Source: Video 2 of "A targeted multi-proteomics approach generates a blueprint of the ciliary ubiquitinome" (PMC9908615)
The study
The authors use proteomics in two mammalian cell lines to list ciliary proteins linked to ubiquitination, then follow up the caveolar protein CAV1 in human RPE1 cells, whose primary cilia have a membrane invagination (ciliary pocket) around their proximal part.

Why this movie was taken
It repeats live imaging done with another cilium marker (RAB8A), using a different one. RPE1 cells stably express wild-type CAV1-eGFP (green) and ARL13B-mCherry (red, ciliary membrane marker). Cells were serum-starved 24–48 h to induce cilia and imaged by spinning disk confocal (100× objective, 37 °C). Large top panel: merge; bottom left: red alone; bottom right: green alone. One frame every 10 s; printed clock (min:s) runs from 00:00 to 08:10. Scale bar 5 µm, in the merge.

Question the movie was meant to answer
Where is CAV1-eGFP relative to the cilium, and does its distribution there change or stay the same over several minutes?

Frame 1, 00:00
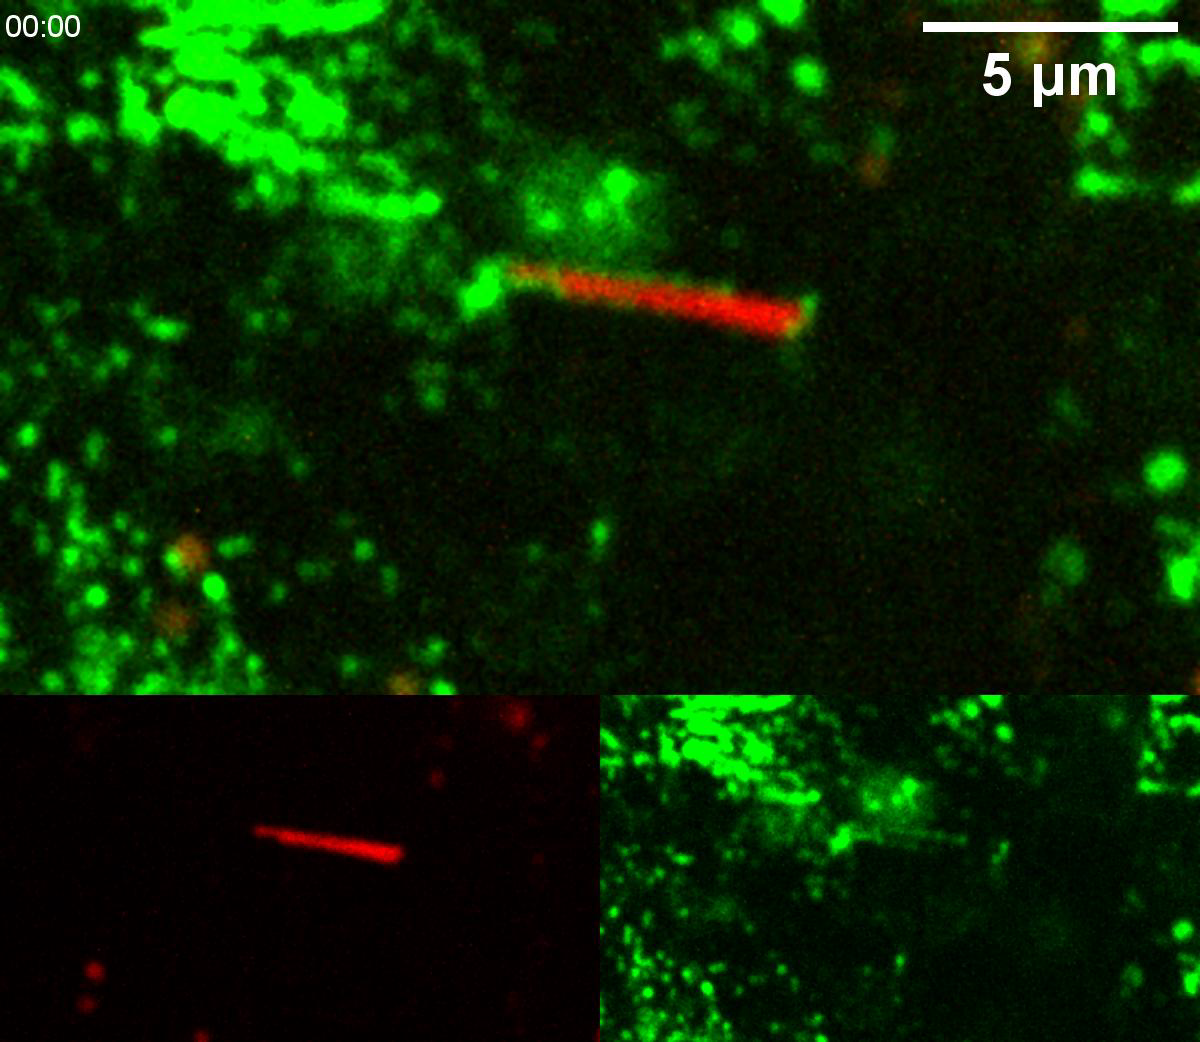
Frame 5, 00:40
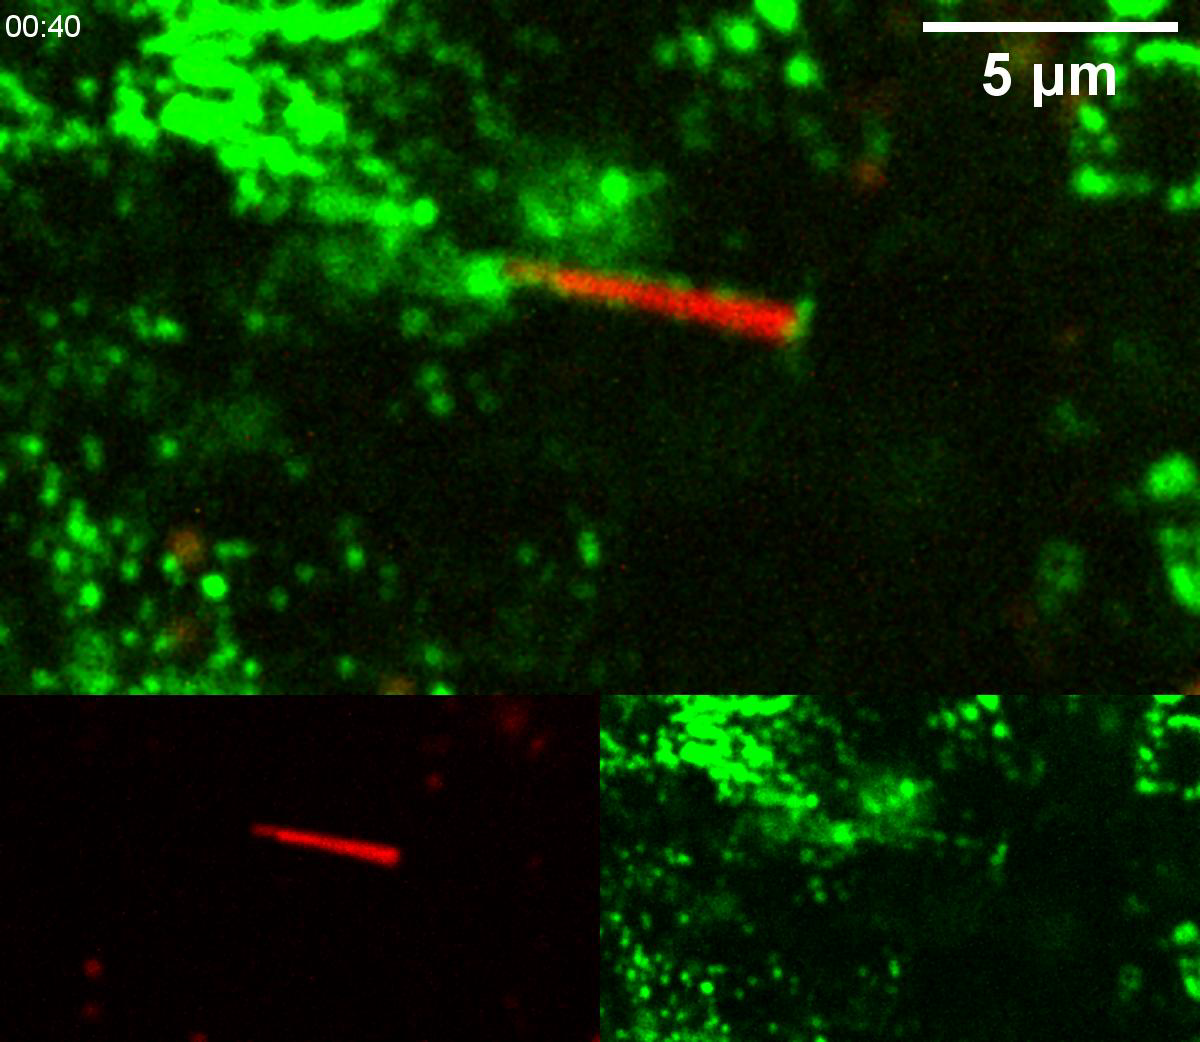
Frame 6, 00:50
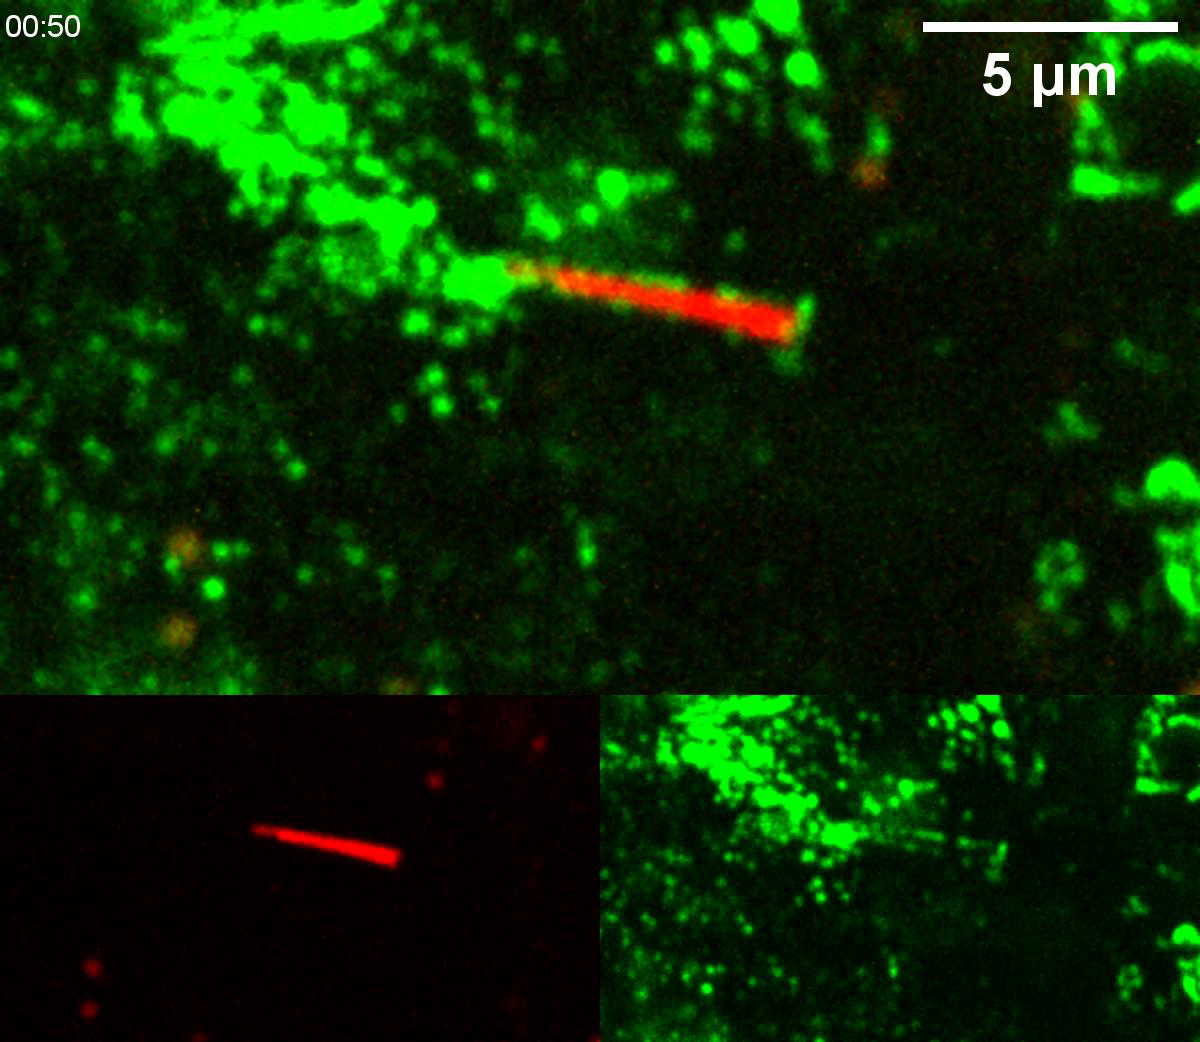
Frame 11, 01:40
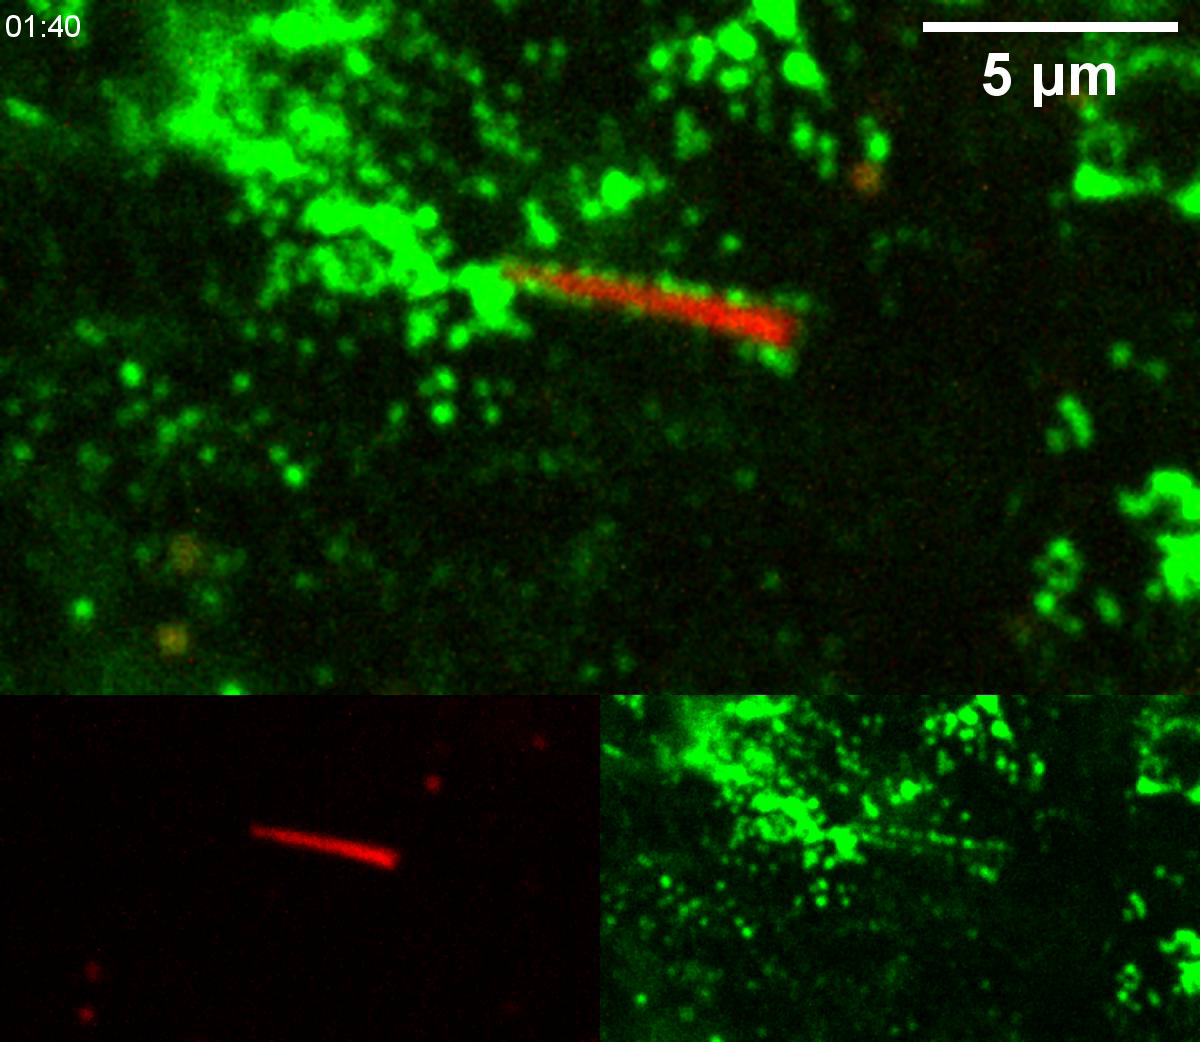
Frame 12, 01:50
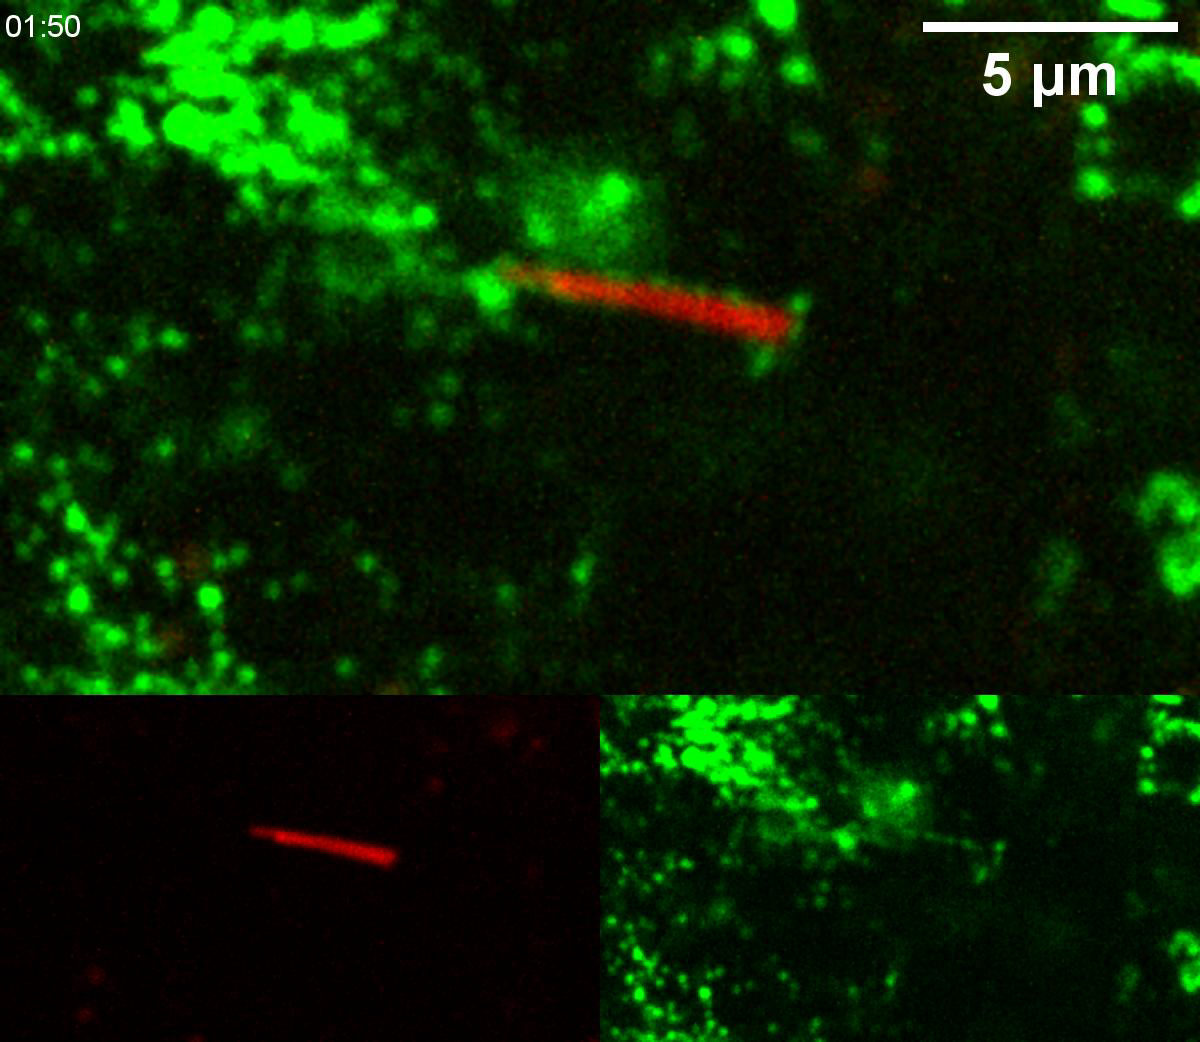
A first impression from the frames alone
A CAV1 crossbar or pair of patches, wider than the shaft, stays coupled to the far end of the cilium and is separated from the side lines. Seen: paired patches or a nearly continuous bar lie just beyond the ARL13B signal throughout. They recur after each focus shift and travel with the shaft end as the cilium drifts by roughly 1 µm. A stretch with weak CAV1 separates them from the two flanking lines, most clearly late in the movie. Inference: a ring of CAV1 membrane seen edge-on would give a patch on each side in section and a bar at other heights, so this may be the rim of a pocket mouth. Alternatives are a cap closing an enclosed cilium, a contact between the tip and another CAV1-bearing membrane (including a neighbouring cell's), or the true base if polarity is reversed. The background predicts CAV1 around the proximal part, not a discrete structure at the other end.

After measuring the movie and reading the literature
Cilium-end caveolin bar is real; which end unclear
A caveolin bar wider than the cilium really does stay on one end of it for eight minutes, and the same paper shows similar patches which it assigns to the cilium base, but nothing in this movie proves whether this end is the base or the tip.

The test that would settle this finding, a centriole or transition-zone marker in the same cilium, is not available. So I can confirm the structure but not which end of the cilium it marks.

The structure is real in this one cilium. CAV1 at the wide ARL13B end outshines the neighbouring gap in 48 of 50 frames; the two failures coincide with brightness or focus changes. It peaks about 98 nm beyond the red edge, spans 1.28 µm against 0.59 µm for the blurred shaft, and is wider than the shaft in 50 of 50 frames. It follows the shaft end further than surrounding CAV1 moves, though steps correlate at only 0.60. Mid-movie it is a cup, later a loop.

The first reader missed that the opposite end also holds a persistent, saturated CAV1 patch, which follows its end about as well (x-correlation 0.94 against 0.96). Co-movement is therefore not special to the bar.

Three things suggest the bar end is the base. The authors describe basal CAV1 just distal to the marker as probable transition zone. In their other ARL13B live cilium, the CAV1 flare lies at the thick, bright end, as here. Their 'TZ' example has paired patches at one end, a bare shaft and a blob beside the other. Video 1 has a similar bar in 68 of 68 frames.

Three things speak against it. In all four other displayed cilia with both features, the side lines adjoin the bar end; here they run to the opposite end, leaving a 1-2 µm weak stretch. That opposite end has its own patch and a narrow red segment, and in Video 1 the narrow end is the pocket-bearing one, although with a different marker. Finally, the bar is wider than a transition zone. End jitter did not discriminate.

The two fixed cilia of Fig. 8A,B show no distinct end bar. Mutant Video 3 shows mainly a lateral lump, yet with a weak terminal peak, so it is not a clean negative.

My balance is about 55% basal CAV1, as the paper describes, and about 40% a cup, contact or rim at a true tip. CAV1 at the RPE1 transition zone is already published, and distal CAV1 was reported there after KIF13B loss. What could be new is narrow: a separate distal CAV1 structure in one wild-type cilium, if the polarity holds. Membrane identity and mechanism are untested, and the pictures of Supplementary Figs S3 and S4 were not available to me.

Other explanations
If the first reader's polarity is right (about 40% together): (a) cup or cap of pocket membrane around the tip of an enclosed cilium, about 17%; for: cup and loop shapes, and RPE cilia can be long and intracellular (PMC4972980, abstract); against: weak wall between lines and cup. (b) Tip contact with another CAV1-bearing membrane or neighbouring cell, about 13%; for: changing loop, gap; against: near-constant 98 nm offset over 8 min. (c) Open pocket rim, about 10%; for: paired patches wider than the shaft; against: ARL13B stops at the bar, so the tip would have to be flush with the mouth in every frame. (d) Chromatic, focus or display artefact, or another structure, about 5%; against: persists in 48/50 frames, no measured offset, width is across the shaft.

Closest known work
PMC9908615 (source, opened): same cells, similar terminal CAV1 assigned to TZ and counted. PMC5290278 (opened passages; nearest independent paper): endogenous and GFP-CAV1 enriched at the RPE1 TZ, distal to CEP164; after KIF13B depletion CAV1 accumulates along and near the distal cilium, so distal CAV1 is known but only on perturbation. Left as new at most: a micrometre-wide bar separated from side lines, in one live wild-type cilium. PMC6347608 (opened passages): PACSIN/EHD1 dynamics and tubules at the RPE1 pocket; not CAV1. PMC4972980 and PMC6362014: abstracts only.

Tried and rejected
My first draft gave 80% to reversed polarity; the coupled CAV1 patch at the other end and the 4-of-4 side-line mismatch made that too high. End jitter (transverse 21 vs 19 nm) is uninformative; axial 121 vs 22 nm reflects thresholding of the dim end. Red thickness as a polarity ruler: Fig. 8E and Video 1 point opposite ways. Field drift alone: rejected. Literature searches gave no polarity ruler and no CAV1 tip cap or pocket-mouth ring.

